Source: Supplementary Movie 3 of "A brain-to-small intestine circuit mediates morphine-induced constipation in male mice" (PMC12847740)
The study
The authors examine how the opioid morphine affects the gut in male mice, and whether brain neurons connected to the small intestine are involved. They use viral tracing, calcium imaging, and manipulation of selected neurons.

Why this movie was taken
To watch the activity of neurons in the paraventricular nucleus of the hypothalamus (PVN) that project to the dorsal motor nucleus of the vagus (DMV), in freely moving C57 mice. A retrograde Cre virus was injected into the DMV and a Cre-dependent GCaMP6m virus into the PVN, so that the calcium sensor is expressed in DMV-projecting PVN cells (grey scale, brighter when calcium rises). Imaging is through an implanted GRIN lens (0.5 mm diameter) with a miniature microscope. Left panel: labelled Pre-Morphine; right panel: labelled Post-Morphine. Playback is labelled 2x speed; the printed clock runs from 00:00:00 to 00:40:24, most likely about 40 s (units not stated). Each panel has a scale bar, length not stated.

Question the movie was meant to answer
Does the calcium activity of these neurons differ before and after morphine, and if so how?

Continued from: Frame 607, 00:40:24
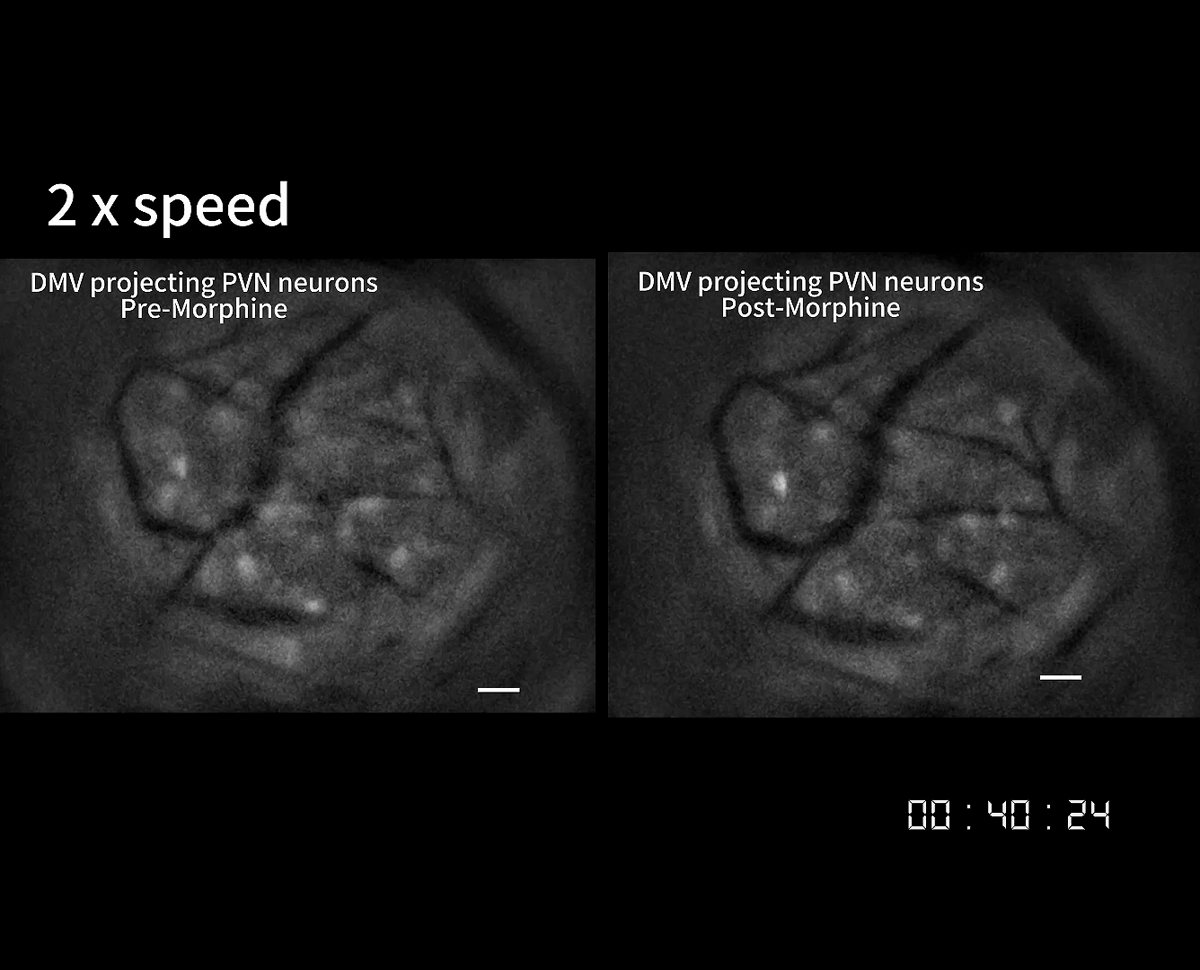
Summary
PVN neurons that project to the DMV can influence the vagal output that supplies the gut. Spikes in these neurons let calcium in, mainly through voltage-gated channels, and GCaMP6m brightens until the calcium is cleared.

Before morphine, activity moved between cells. The outer neuron of the vessel-bounded patch burst five times, near 01:04, 09:20, 18:20, 25:40 and 30:05. A neuron beside the main vessel peaked near 07:00 and one in the far cluster near 08:25. Neurons in the group beside the main vessel brightened together from about 28:20, most strongly near 29:50. The lower-corner patch neuron burst by 36:00. Opposite changes in close neighbours suggest largely separate inputs, with possible brief shared drive.

After morphine, most visible neurons held a steady signal. Three strong rises appeared, each in a different neuron: at the upper edge of the group beside the main vessel near 02:40, in the outer patch neuron near 22:24, and in the elongated patch neuron from about 38:15 to the end. A few weaker gains occurred elsewhere. Steady brightness may be resting calcium or sensor level, not firing.

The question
The movie answers it partly. Calcium activity does differ. Among the 36 most prominent sites in each panel, fast rises numbered about 39 at 14 sites before morphine and 7 at 6 sites after; counting only the strongest gives about 13 against 3. The outer neuron fired five times before and once clearly after. No group activation appeared after morphine. Activity is reduced rather than abolished. In the outer neuron, the fall to half took about 1.3 clock units after morphine and 0.9 to 1.5 before, so calcium clearance looks unchanged and fewer bursts explain the difference better.

One pair of short recordings, with no vehicle control shown, cannot prove that morphine caused this. Focus differs slightly, and vessel contrast fluctuates more before morphine, so movement may inflate the weaker joint rises there; removing that component leaves 36 fast rises against 6. The post-morphine picture is also refreshed less often. Arousal or bleaching could contribute. The movie cannot separate direct opioid inhibition from altered synaptic input, or show the effect on the gut. In slices of another hypothalamic nucleus, acute morphine reduced inhibitory and increased excitatory synaptic events (PMC4177659), so the direction here cannot be assumed from synapses alone.

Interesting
First, the three neurons that fired strongly after morphine match, by position among the vessels, neurons that were also active before. Morphine may thin out bursts within the same active cells rather than silence them and recruit others. The elongated neuron was bright before morphine at 29:36 and again at 40:24 after it; it may lack mu receptors or receive stronger excitation. I am fairly confident of the matches, but not of resistance. Cell registration across repeated vehicle, morphine and naloxone sessions, followed by Oprm1 in situ hybridisation, would test it.

Second, many neurons rose together near 29:30, before morphine. They may share an input; oxytocin neurons can burst synchronously during suckling in lactating females (PMC8951898), but whether such cells are filmed here is unknown. Confidence is low for the wider group, because the co-rise falls to chance level once vessel contrast is taken into account, and moderate for the cells beside the main vessel. Two-photon imaging with motion tracking and paired slice recordings would help.

Third, the outer patch neuron burst at intervals of about 8, 9, 7 and then 4 clock units before morphine. This could reflect intrinsic bursting or recurring input, such as visceral feedback. Confidence in a rhythm is low, with five events. Longer recordings alongside gut motility, with synaptic blockers in slices, could distinguish these.

